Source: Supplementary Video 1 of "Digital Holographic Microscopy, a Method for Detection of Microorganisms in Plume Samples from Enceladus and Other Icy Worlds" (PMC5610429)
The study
The authors test how few microorganisms an off-axis digital holographic microscope can detect, using dilutions of a laboratory bacterium and two natural samples from the Canadian High Arctic, with future missions to icy moons in mind.

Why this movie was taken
It belongs to the tests on natural samples. The water comes from the main pool of a cold spring at Gypsum Hill, Axel Heiberg Island, kept unfrozen at +4°C and put in a 0.8 mm deep chamber without concentration or staining. There are no markers or colours: the grey image is made with 405 nm laser light, and is probably an amplitude reconstruction on one plane (the file does not say whether it is this or a processed hologram). Objects away from the plane shown can appear as rings or fringes. Single panel; scale bar 10 µm. The frame interval is not stated for this sample, and no clock is printed.

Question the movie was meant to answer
What, if anything, can be seen in this untreated spring water, and can it be recognised as microorganisms or as non-living particles?

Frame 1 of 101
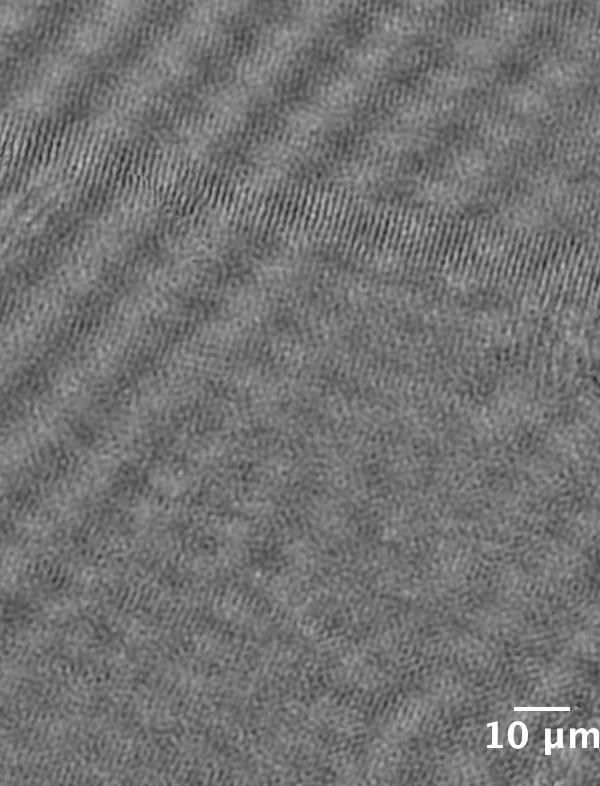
The system is raw water from a perennial cold spring, a dilute suspension that may hold free-living bacteria and archaea alongside mineral grains. Other work describes the Gypsum Hill springs as salty, sulfide-bearing and poor in oxygen and organic carbon, with communities that include sulfur-oxidising and sulfur-reducing bacteria living largely on chemical energy [PMC10494364]. Such cells would typically be about a micrometre across. Unstained, they reveal themselves only by slightly delaying and scattering the laser light, because their cytoplasm is a little denser than the brine.

The experiment asks whether anything suspended here behaves as if alive. A swimming cell drives itself with flagella and can outrun or cross any current, whereas a mineral grain or a non-motile cell only jitters by Brownian motion, sinks or drifts with the water. Stillness therefore would not exclude life.

At this moment no cell or particle can be identified with confidence: a bright speck of bacterial size looks much like its speckled surroundings, and the striped bands are laser interference, not filaments or a biofilm. Sparse water could explain this. The visible area, about 110 by 140 µm, through the full depth encloses only about 0.012 µl, so the roughly 10⁴ cells per ml reported for these spring waters [PMC10494364] would put only about 0.1 cell in it. Cells may also lie at other depths or scatter too weakly.

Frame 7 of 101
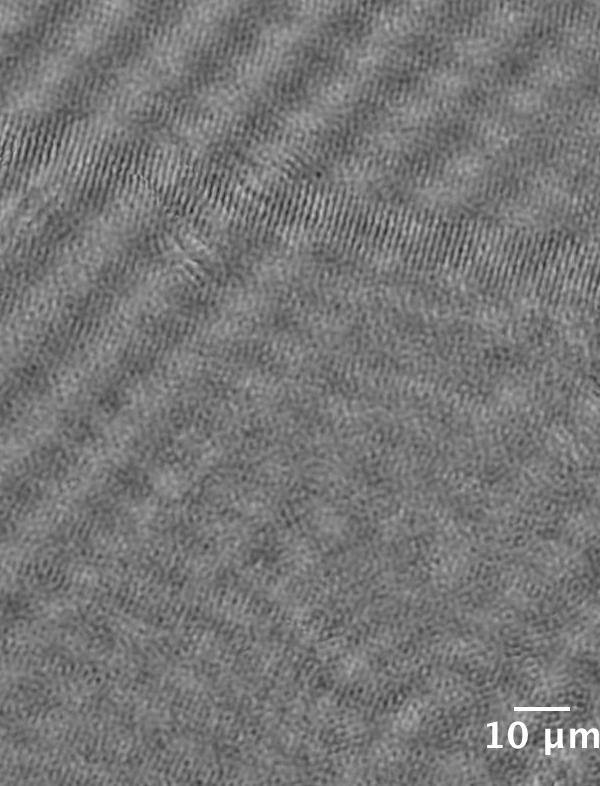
A bright speck about the size of a bacterium may be moving through the spring water, well away from the interference band. It keeps its identity over these frames and shifts about 2 µm toward the band, against speckle that stays put, so it is probably a suspended particle. Two micrometres is too little to tell swimming from Brownian motion or drift.

Near the band something else begins to scatter light, and it is not recognisable as a cell. Just beside and across the band, two sets of short curved fringes, roughly 20 µm apart, are barely hinted at early on, strengthen by the middle of the interval and persist to its end. Their facing positions suggest opposite parts of one diffraction pattern, so the object would lie between them, at another depth, and their spacing is not its size.

A bacterium, a small clump or a mineral grain could each make the fringes. A change in depth or orientation might explain their strengthening, by swimming, sinking or being carried in the water. This pattern shows no clear sideways travel, so nothing indicates flagellar propulsion there, and a non-motile cell remains as plausible as a grain.

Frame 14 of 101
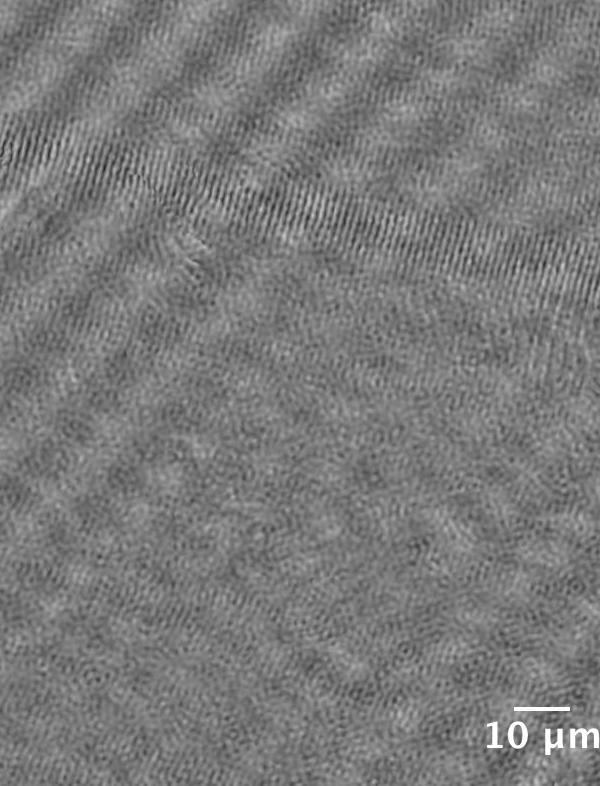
The small bright particle keeps moving toward the interference band, covering about 6 µm over this interval, more than in the one before. About 2 µm of that comes in the single step to frame 14, where the broad shading of the whole field also jumps, so the recording probably skips some time there. One particle moving across fixed speckle could be a drifting grain, a carried cell or a slow swimmer.

The scatterer beside the band is probably still present but changes in strength while its pattern keeps the same place. Its paired fringes are clearest early in the interval, fade almost into the speckle, and then the set below the band partly returns while its partner stays weak. This weakens my earlier suggestion of sinking or steady movement in depth, which should alter the pattern progressively. A small elongated cell or grain rocking by Brownian rotation could scatter unevenly like this, but the fringes keep nearly the same orientation, so a drift in the optical phase of the background is equally possible.

A patch of fine stripes below the band near the far side of the field strengthens again in a place where the opening frames already showed it. It runs parallel to the band and is probably interference, not a newly arrived particle.

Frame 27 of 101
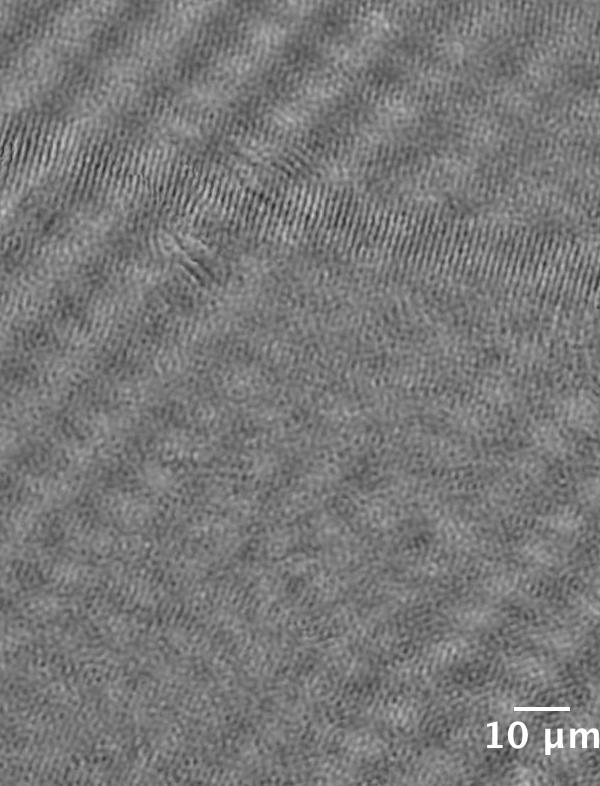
The small bright particle probably continues on the same course toward the interference band, about 4 µm further over this interval, although it sinks into the speckle in several frames and its position is less certain there. Fading like this could come from a slight change of depth or tilt, and does not separate a cell from a grain.

Beside the band, one scatterer probably accounts for both fringe sets, because they return together. The set below the band nearly vanishes, flickers weakly, then sharpens quickly at the end of the interval, just as its partner across the band becomes distinct again. The pattern comes back in essentially the same place and orientation. A freely tumbling rod should scatter toward varying directions, so this favours an object held at a surface, such as an attached cell or a lodged grain, or a fixed defect in the optical path. A motionless particle seen through a fluctuating laser phase could also flicker like this, and neither the flicker nor the lack of travel shows active swimming.

The striped patch near the far side has faded without leaving a particle behind, so it was probably interference.

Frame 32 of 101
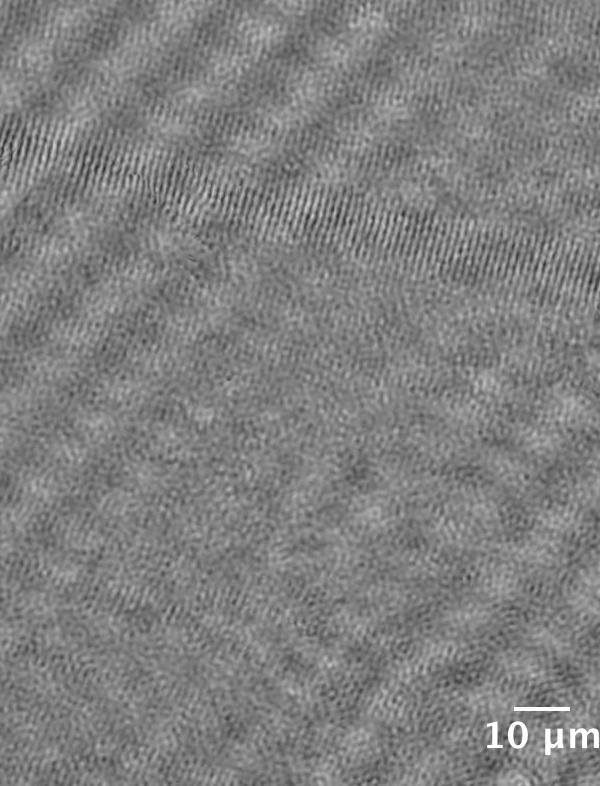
The spring water changes in one step here: going into frame 32 the broad shading over the whole field jumps, so the recording probably skips some time. The small bright particle is faint before the step and visible again after it, roughly 6 µm nearer the interference band than at the start of the interval, on the line it was already following. That continuity makes a real suspended particle more likely than chance speckle, but it could be swimming, drifting or sinking.

The paired fringes beside the band strengthen together up to the step and are almost gone after it, leaving only a trace of the set below the band. Because time may be missing, the loss need not have been sudden. A cell swimming away, or a grain carried by flow, should drag its pattern sideways or change its ring spacing, and neither is seen before the gap. A fixed grain or defect seen through a drifting laser phase explains the flicker simply. The steady contrast of the interference band argues against a general loss of signal.

I leaned too heavily on the shared timing as proof of one scatterer, because an optical fluctuation could make two separate objects vary together.

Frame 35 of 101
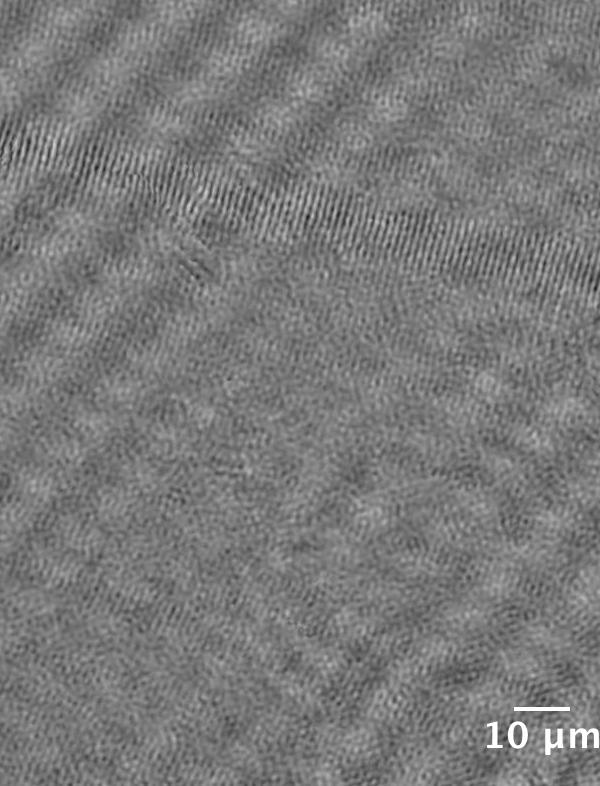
The small bright particle is clear again and creeps a further 1 µm or so toward the interference band. Its movement against motionless speckle marks it as something suspended in the water, but so short a step fits drift or diffusion as well as swimming.

Whatever scatters light beside the band has not left the water either: the fringe set below the band returns one frame after almost vanishing, in the same place and orientation, though at only about a third of its earlier strength. Its partner across the band barely rises out of the stripes. A cell that had swum off, or a grain carried away by flow, would be unlikely to reappear so exactly, so a fixed object or optical defect remains the best reading.

A shift in laser phase could change the contrast of the two sets unevenly. So could an attached cell or lodged grain that tilts slightly and redirects its scatter. Brownian rocking of a micrometre-sized rod in cold brine would probably take from tenths of a second to seconds, but without the frame interval its speed cannot separate these options, and nothing yet distinguishes life from mineral.

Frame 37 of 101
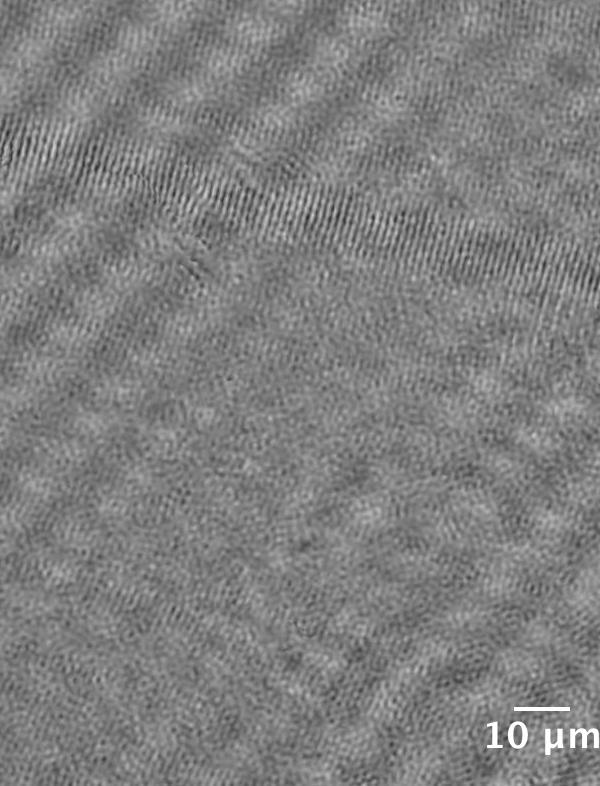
The small bright particle advances again toward the interference band, by about 1 µm, as a compact bright spot of bacterial size. This is a single new picture, so it adds a step to the track without showing whether the particle is driven by flagella or carried by the water.

The candidate scatterer beside the band keeps its place and fringe orientation: the set below the band is still present, slightly fainter, while its partner remains hard to separate from the band. That fits the fixed object or optical defect already favoured, though a non-motile cell stuck to the wall is not excluded. If it is a real object in the chamber, it does not share the particle's motion.

Faint stripes now reach a little further below the band near the far side of the field. A cell or grain drifting in at another depth could produce an outer fringe like this, but the stripes run nearly parallel to those of the band and show no curved, centred pattern. A shift in the laser interference is therefore more likely.

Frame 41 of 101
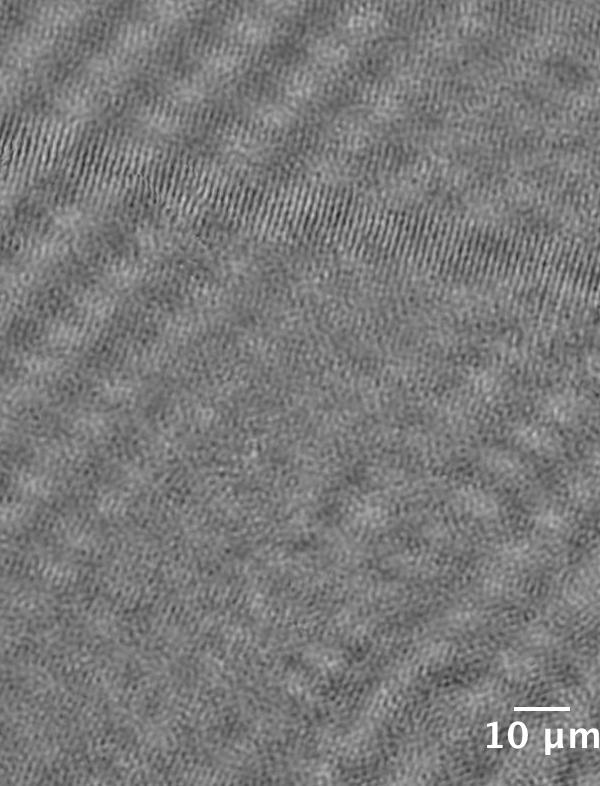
The small bright particle moves steadily on toward the interference band, about 2 µm over this interval, and stands out more strongly. With 405 nm light, other work found prokaryotes brighter than their background in amplitude images, and found that non-motile ones could not be told from debris [PMC4728210]. Its brightness and size therefore allow a cell, but do not identify one, and its slow one-way course fits drift at least as well as swimming.

The candidate scatterer beside the band goes through another cycle without moving. Both fringe sets sharpen together by frame 38, weaken by frame 40 and are nearly lost at frame 41, keeping their place and orientation. Since the same pattern has come back after earlier losses, this fading is poor evidence that anything left the plane. A fixed object or defect seen through a fluctuating laser phase still fits best.

Lack of travel argues against swimming at that site, but less against a free, non-motile cell: a micrometre-sized cell in cold water would probably diffuse only about 1 µm in a second. The faint stripes near the far side stay alongside the band, supporting interference.

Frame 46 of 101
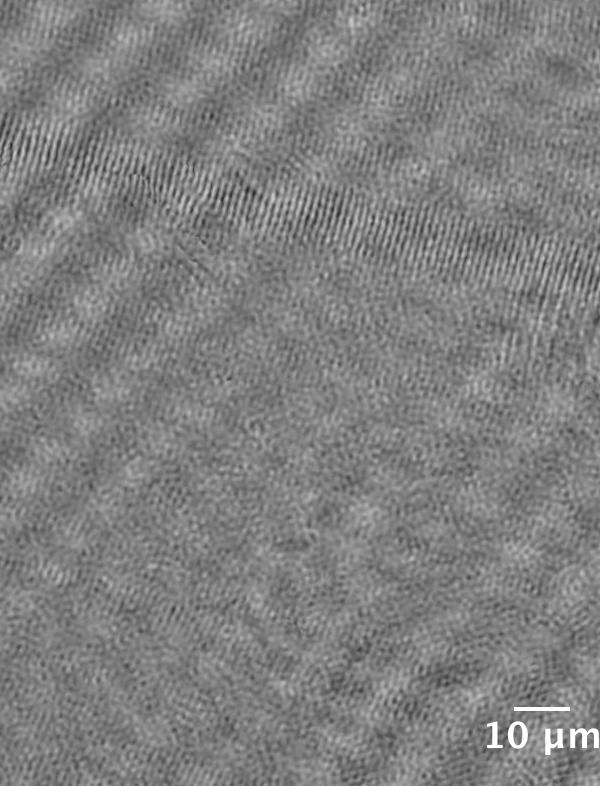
The small bright particle travels about 4 µm toward the interference band, but most of that comes in the one step to frame 46. The broad shading across the field and the stripes near the far side change in the same step, so the recording probably skips time there, and the jump is not a burst of swimming. After it the particle shows a dark arc on its leading side, as a slight change of depth or orientation could produce.

The candidate scatterer again comes back without having travelled. Its fringes stay weak through frame 44, then by frame 46 the set below the band is visible again and its partner faintly so, in their earlier place and orientation. A small mark, roughly 2–3 µm long, stays fixed between the band and the lower set even while the fringes are faint. It could be a stuck cell or grain, but an optical defect would stay just as still.

Because time is probably missing just before frame 46, the fringes' return together with the new shading need not share a cause. The flicker remains poor evidence of life, though it does not exclude a motionless cell.

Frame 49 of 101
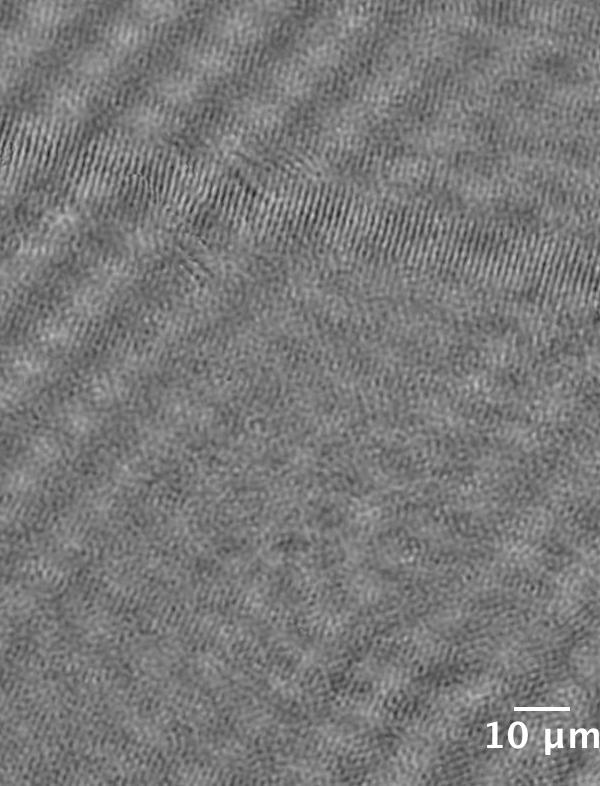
The small bright particle moves only about 1 µm toward the interference band, with the dark arc still on its leading side. The slow step shows that its pace per frame varies little by little without reversing, as drift with some Brownian jitter would give; swimming cells often change direction, though a slow, smooth swimmer is not excluded.

The candidate scatterer strengthens again without travelling. The set of fringes below the band broadens and sharpens from frame 46 to 49, while its partner across the band goes from faint to distinct, both in their usual place. The small mark between the band and the lower set also stays put, as an attached cell, a lodged grain or a defect would.

The stripes below the band near the far side persist through frame 48 but have largely faded by frame 49, just as the paired fringes are strongest. The two places therefore do not simply brighten together. A drifting laser phase could still affect separate places differently, but local causes regain some weight, such as a stuck cell or grain shifting its tilt slightly. The image cannot separate these, so that object remains unidentified.

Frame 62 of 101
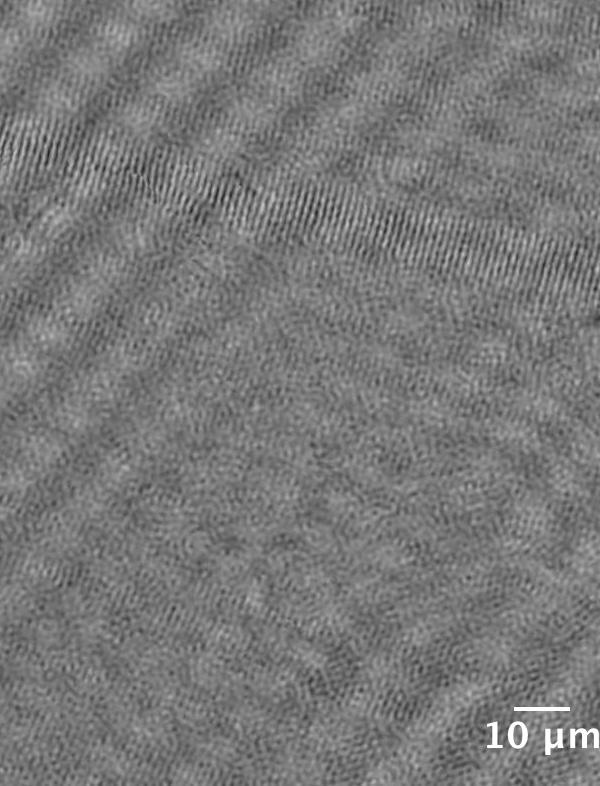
The small bright particle continues toward the interference band, about 4 µm in this interval, without turning back. Any sideways wandering is small beside this advance, so it is not simply diffusing. A weak current or sinking would carry a grain or a non-motile cell this way; no second moving particle is clear enough to show whether the water itself is moving.

The candidate scatterer beside the band passes through two more cycles of strengthening and fading without travelling. Both fringe sets are strong at frame 51, weaken by 53 and are almost lost at 55. They are strong again at 58 and 60, then nearly vanish at 62, each time returning with the same place, spacing and orientation.

A free cell swimming, sinking or diffusing through depth would be unlikely to restore one pattern so exactly so often. A tethered cell swinging through many angles should also redirect its fringes, so the local tilting I gave more weight to last time now looks less likely. A stationary object or optical defect, revealed intermittently by changing laser phase or imperfect background subtraction, explains the repeats more simply. That object could still be a motionless cell on the wall.

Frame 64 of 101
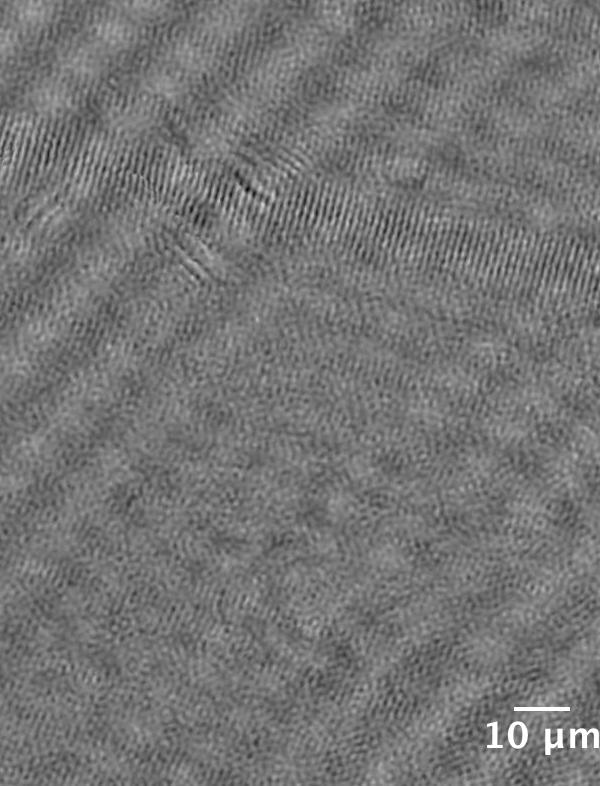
The small bright particle appears about 3 µm nearer the interference band at frame 63, then about 2 µm nearer still at 64. The first step coincides with a jump in the shading of the whole field, so time has probably been skipped; the larger displacement is not evidence of a swimming burst. The particle is faint here, so the second step is less certain.

The candidate scatterer returns in its old place across the same gap. Both fringe sets, nearly absent at frame 62, are strong at 63 and a little weaker at 64, with the same spacing and orientation. How quickly they returned is therefore unknown, but so exact a return still fits a stationary object, or a defect, whose visibility changes, better than a cell swimming or diffusing back into range.

A patch of short stripes below the band, on the near side of the field, remains visible even when the pair is almost lost. Whatever hides the pair therefore does not erase all nearby detail, so laser phase or background subtraction would have to act unevenly. The object could be a wall-bound cell, a grain or a flaw, and its flicker does not indicate metabolism or motility.

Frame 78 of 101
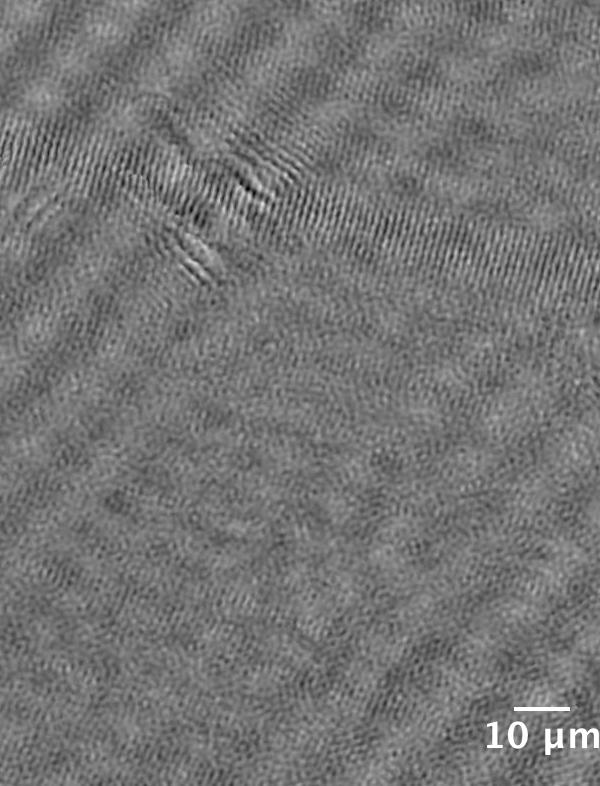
The small bright particle moves steadily on, about 6.5 µm toward the interference band and slightly to one side, and is distinct in nearly every frame from 69. From then it often carries a dark arc on its leading side. Such smooth one-way travel shows a real suspended particle; a current or sinking would explain it, and no turn, pause or reversal points to flagella.

The candidate scatterer ends this interval with a fuller pattern than at its start. Its paired fringes hold at moderate strength through frame 69, dip by about a third at 71 without disappearing, recover from 73 and are strong at 76 and 78. Further fringes now extend outward across the band, and a dark arc beside them is clearer, while the inner fringes keep their place and roughly their spacing.

Arcs on several sides make one out-of-focus object centred on the band somewhat more plausible again, though overlapping patterns could mimic this. A cell swimming, or a grain sinking, through depth should change the spacing, so the extra fringes probably reflect higher contrast rather than travel. The band and the short stripes on the near side change much less, so a uniform gain in signal is unlikely.

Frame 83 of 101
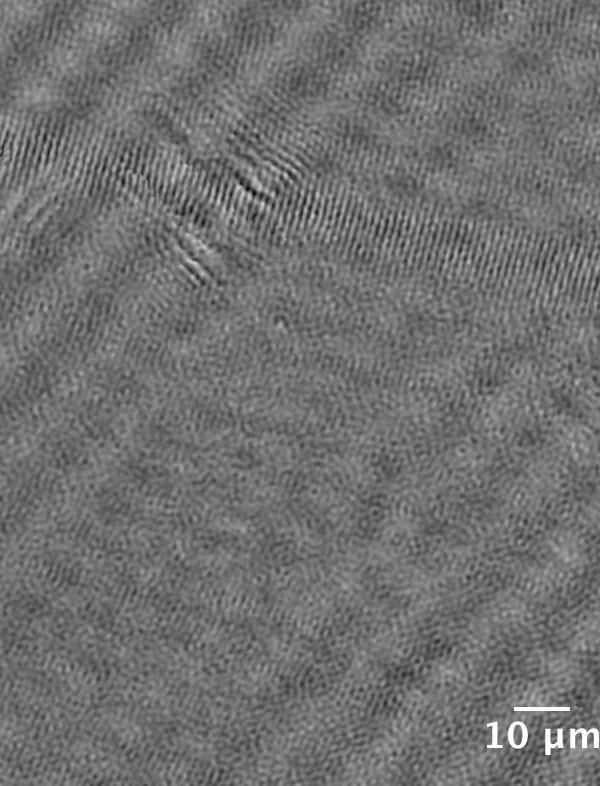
The small bright particle that has been crossing the water is now easy to see. It moves about 4 µm over this interval and at frame 83 stands out as a compact mark, part bright and part dark, some 20 µm from the lower fringe set. It did not newly appear there: at frames 78 to 81 it sits a few micrometres back along its path. About half of the advance falls in the step to frame 83, where the broad shading also jumps, so time was probably skipped and the step is not a dart.

In other work with this kind of microscope, steady movement across the background was enough to tell a particle from speckle, but not a non-motile prokaryote from debris [PMC4728210]. This particle passes the first test. Its direct course toward the band gives no sign of swimming against or across a current, so a drifting cell and a drifting grain both remain possible.

The older scatterer does not change: both fringe sets stay strong throughout, in the same place and with the same spacing. This steady spell fits the fixed object or defect already favoured, and a motionless wall-bound cell remains possible.

